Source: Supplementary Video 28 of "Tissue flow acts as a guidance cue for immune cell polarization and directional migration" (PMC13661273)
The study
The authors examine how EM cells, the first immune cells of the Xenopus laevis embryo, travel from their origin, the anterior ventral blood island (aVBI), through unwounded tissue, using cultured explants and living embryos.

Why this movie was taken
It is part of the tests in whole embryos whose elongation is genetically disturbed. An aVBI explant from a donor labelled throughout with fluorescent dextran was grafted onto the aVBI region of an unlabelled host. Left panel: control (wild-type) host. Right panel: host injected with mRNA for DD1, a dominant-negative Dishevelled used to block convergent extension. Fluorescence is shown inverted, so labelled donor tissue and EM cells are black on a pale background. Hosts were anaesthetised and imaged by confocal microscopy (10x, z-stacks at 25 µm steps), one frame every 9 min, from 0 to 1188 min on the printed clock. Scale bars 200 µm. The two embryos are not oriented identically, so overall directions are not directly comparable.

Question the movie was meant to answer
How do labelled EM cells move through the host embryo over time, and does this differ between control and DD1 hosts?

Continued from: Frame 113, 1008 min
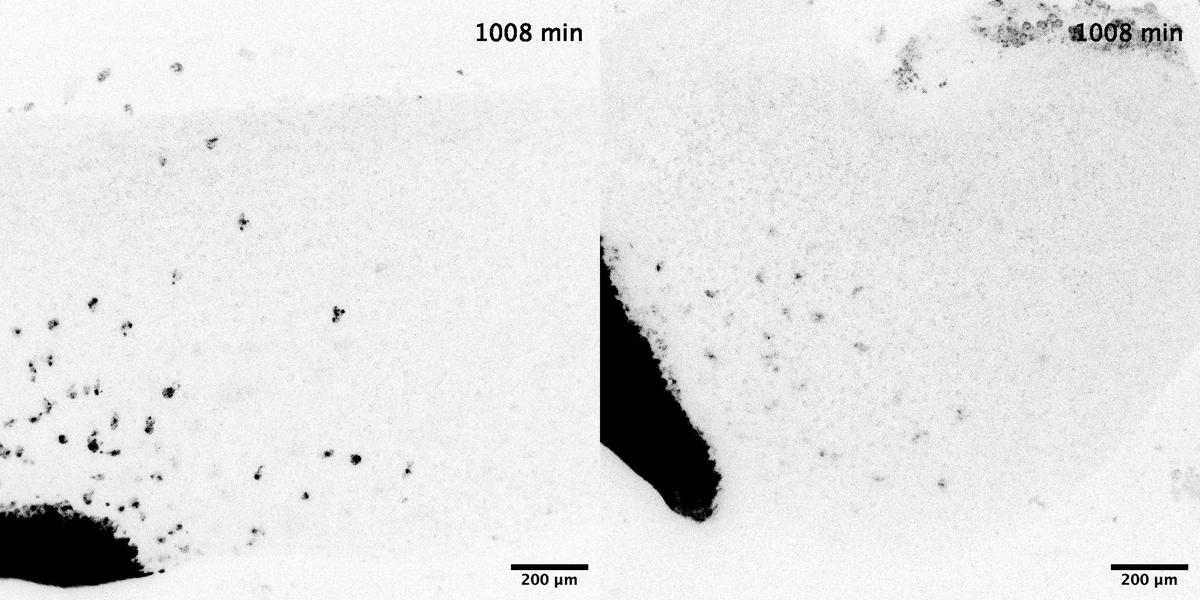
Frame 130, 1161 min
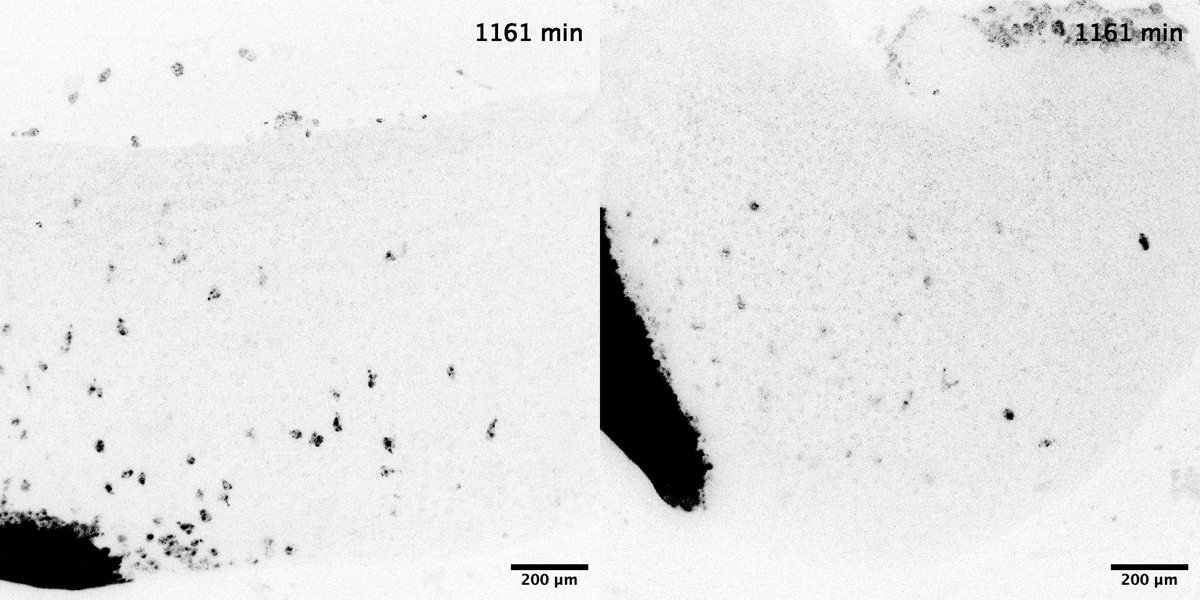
The control EM cells keep colonising new tissue while a fresh wave leaves the source. From about 1062 min, some twenty cells crowd beside the graft tip. The tip's 45 µm recession probably exposes some of them, but its loosened margin suggests real release. Farther out, the flank group fans open and its front reaches about 1 mm from the tip. Its former leader stalls between 1080 and 1134 min, and a neighbour overtakes it at about 3 µm/min. The mid-field thins as cells disperse. Labelled spots beyond the body margin stay put, so I do not count them as migrating.

In the DD1 host, one probable single cell travels about 230 µm by 1107 min, turns sharply, and then covers another 230 µm, at 4–5 µm/min. It ends roughly 1.2 mm from the graft, the farthest seen in either host. That cell is exceptional: a second advances only about 120 µm, then compacts, and the typical followed cell nets about 0.6 µm/min, roughly half the control value, so the shared fast phase has not lasted here. Visible cells number about half the control's (30–40 against about 65) and, though mostly faint, have spread through the field. No comparable wave forms at the margin. DD1 tissue thus supports fast, long-range crawling by a few cells; weaker release or entry remains the likelier main difference, although imaging depth may hide cells.

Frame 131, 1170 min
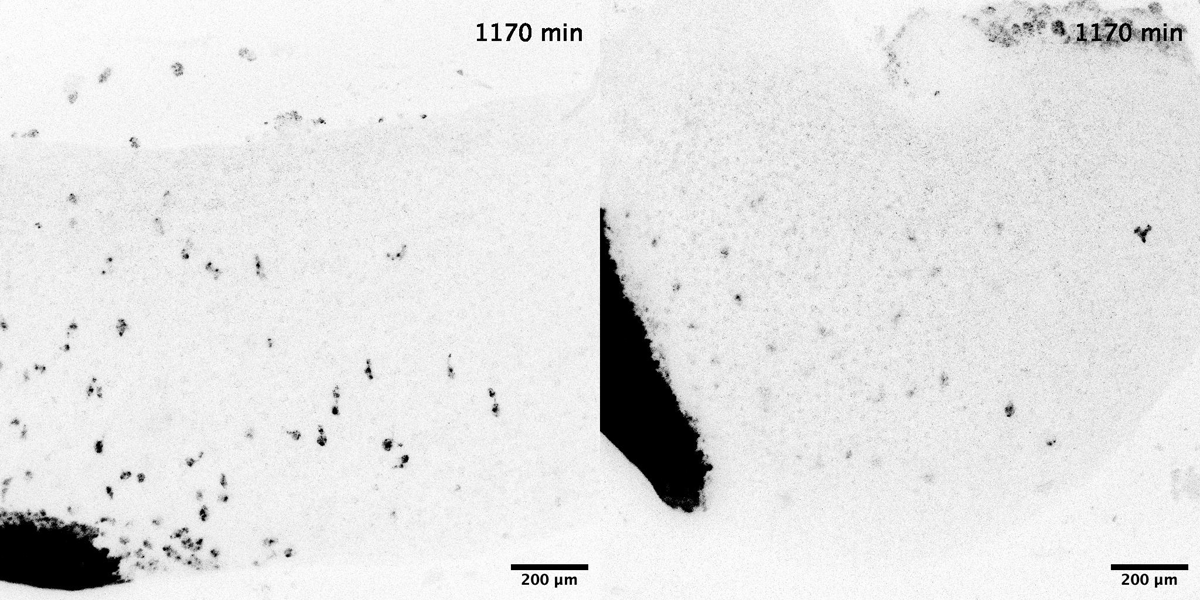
Over these 9 minutes both grafts hold still, so the movement here is active crawling. In the control flank group, one cell that was stretched shifts about 70 µm toward the opposite body margin (over 7 µm/min) and becomes two lobes joined by a thin strand. This is probably a body split between front and rear during a run, though a division cannot be excluded. Its neighbour keeps its body in place while sending a thin process about 40 µm the same way. Another cell moves about 55 µm in the direction its process already pointed, which supports protrusion-led crawling. Several neighbours share this axis, hinting at a local cue or tissue texture, but not all share the heading.

In the DD1 host, the farthest cell slows to roughly 25 µm and changes from compact to three-branched, probably exploring before its next move. Another dark cell fades almost in place, again suggesting that imaging depth hides some emigrants.

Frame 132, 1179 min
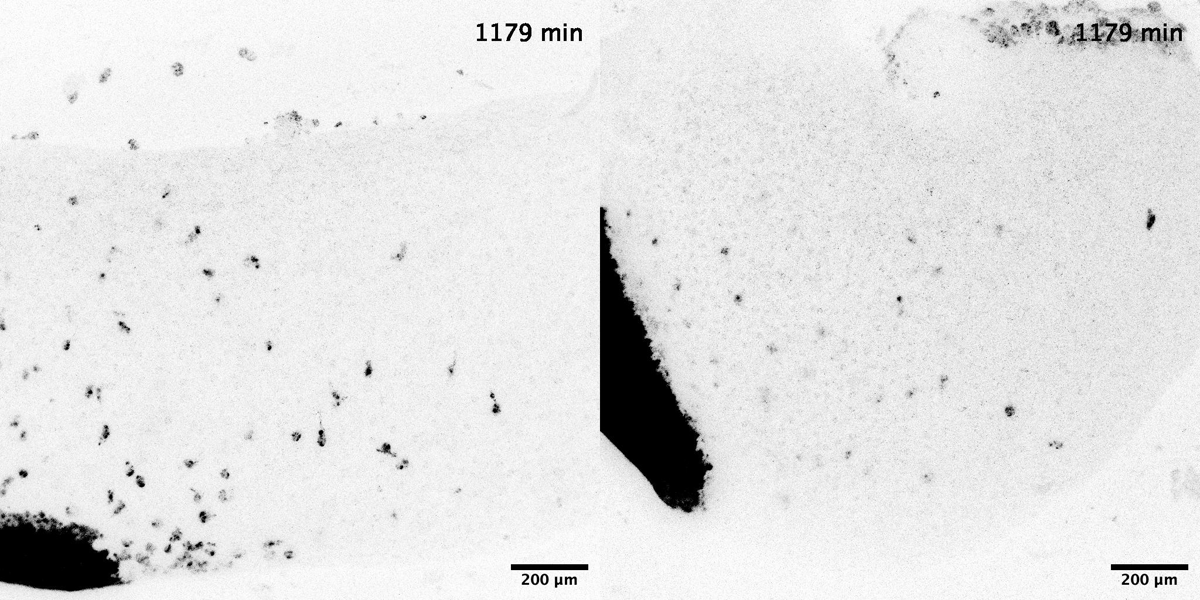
Both grafts again hold still, and the control EM cells show how a single run works: extend, move the body, then retract the rear. One cell near the graft, which carried a faint process at 1170 min, advances about 40 µm (4 µm/min) along that line, leaving a thin tail where its body had been. A mid-field cell probably covers 60–70 µm, trailing a faint rear. Extension does not guarantee travel, however: two cells shorten or withdraw a process and stay put, while another sends out a thread about 50 µm long and its body barely shifts. The paired lobes in the flank group draw closer, favouring one stretched cell over a division.

In the DD1 host, the farthest cell changes from three-branched to elongated and moves about 35–40 µm, consistent with exploring before choosing a direction. A mid-field cell darkens, perhaps entering a better-sampled depth, so the DD1 emigrants are probably still undercounted.

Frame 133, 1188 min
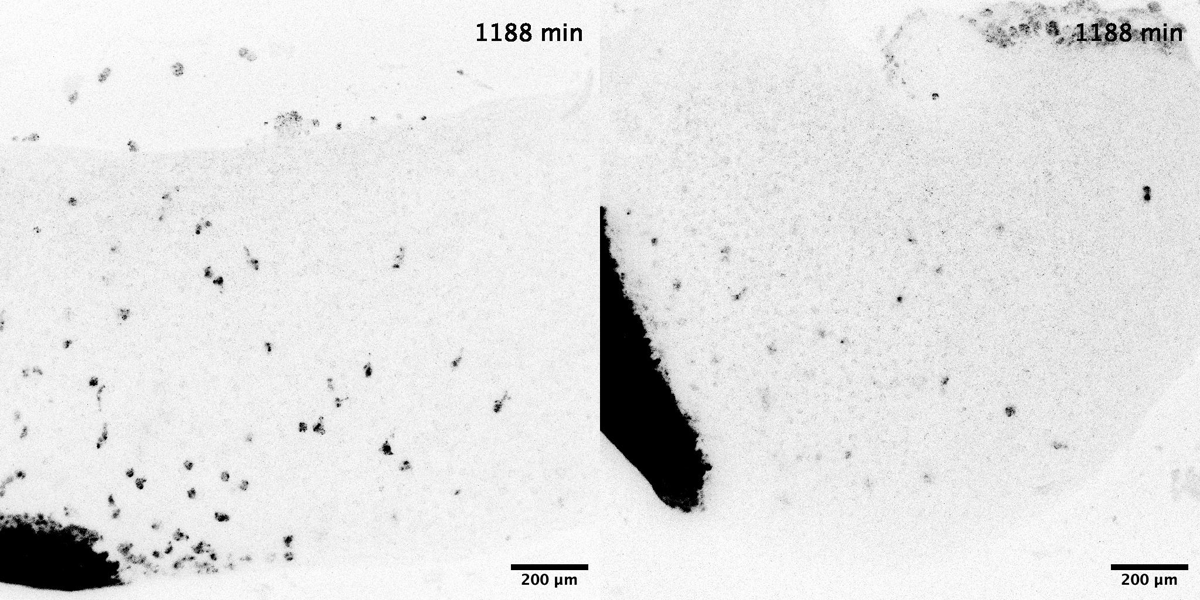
Both grafts hold still again, so the final step shows EM cells repositioning by active crawling. In the control host, one mid-field cell moves its body about 35 µm onto the site of a faint process it had ahead. Another, near the graft, shifts about 45 µm along its process, again supporting protrusion-led movement. Several cells beside the source instead compact and barely move. One faint cell darkens and travels nearly 50 µm (about 5 µm/min) up to a stationary neighbour, and a second pair also draws closer. Neither pair separates before the movie ends, so repulsion on contact remains unproven.

In the DD1 host, the farthest cell resumes its run, covering about 70 µm (8 µm/min) and becoming two-lobed, consistent with its elongation having preceded travel. Most others barely move. Overall, this pair of embryos shows broad, repeatedly replenished dispersal in the control. In DD1, visible emigrants are fewer and fainter, yet individual cells retain fast, long-range motility. Reduced release or entry is still a guess, because depth may hide cells.

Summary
EM cells leave the donor aVBI one by one and crawl through unlabelled host tissue, so the dextran reports where graft-derived cells go, though not their identity. Both grafts were compact at 0 min. By 153 min, about ten cells had left the control graft, against a few faint ones in the DD1 host. Yet by 279 min the DD1 leaders, at two exits, were over 200 µm out, close behind the control front. Control cells spaced out by 423 min, paused in net spread around 567–639 min, then expanded again with new release by 792 min. From about 800 min, cells in both hosts moved faster, the best in runs and stops of roughly 2–6 µm/min. Late, close-interval frames showed some bodies advancing onto earlier processes, consistent with protrusion-led crawling. By 1161 min, about 65 control cells occupied two sectors up to about 1 mm away, while a fresh group crowded the graft tip. DD1 emigrants were about half as many and fainter, yet one probable single cell lay about 1.2 mm from its graft. Host drift contributed at times but cannot explain cells separating or moving against or across it.

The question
The movie partly answers it. In both hosts, labelled cells disperse individually, with pauses, turns and runs, and cover long distances (855, 1161 and 1188 min). Disturbed elongation therefore did not abolish migration in this DD1 host, and its fastest cells matched control speeds. The hosts did differ: control emigrants appeared in numbers earlier, stayed more numerous and were replenished (423, 792 and 1161 min), whereas DD1 emigrants were sparse and faint. After about 1008 min the typical followed DD1 cell also netted only about half the control speed (near 0.6 against 1.1 µm/min). One embryo per condition, unequal grafts, different orientations and uneven depth sampling prevent attributing these differences to DD1. The frames do not show how much DD1 altered elongation, and overall directions cannot be compared. In a companion explant movie of the same study (Supplementary Video 29), EM cells also cross into DD1 tissue, which argues against a complete block to entry.

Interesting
Cells leave each graft mainly from one margin and its adjoining end, while the opposite margin stays smooth (423 and 855 min). Host tissue may offer a local cue or permissive path, or graft polarity may decide. I am confident of the asymmetry, not its cause; rotating the explant by 180° before grafting would separate these.

Cells in both hosts move faster after about 800 min, but the typical DD1 cell slows again after about 1008 min while control cells do not. Maturing EM cells or changing tissue could explain the rise, and altered tissue the fall. Confidence is moderate for the rise and lower for the fall, because faint DD1 cells are hard to follow. Grafting older donors into younger hosts, and the reverse, with automated tracking, would test it.

DD1 emigrants are mostly faint, and some darken or fade almost in place. They may travel deeper than control cells, so apparent scarcity may partly reflect route. Confidence is low, since unequal labelling or optical depth could also explain it. Sectioning fixed hosts, or light-sheet imaging with a myeloid reporter in the donor, would count cells at every depth and confirm their identity.

Two control cells met by about 423–441 min, merged in outline until about 486 min and lay side by side until about 657 min before parting. Such slow separation differs from a prompt recoil, so contact repulsion remains a guess for the even spacing; faster, higher-magnification imaging of encounters would test it.

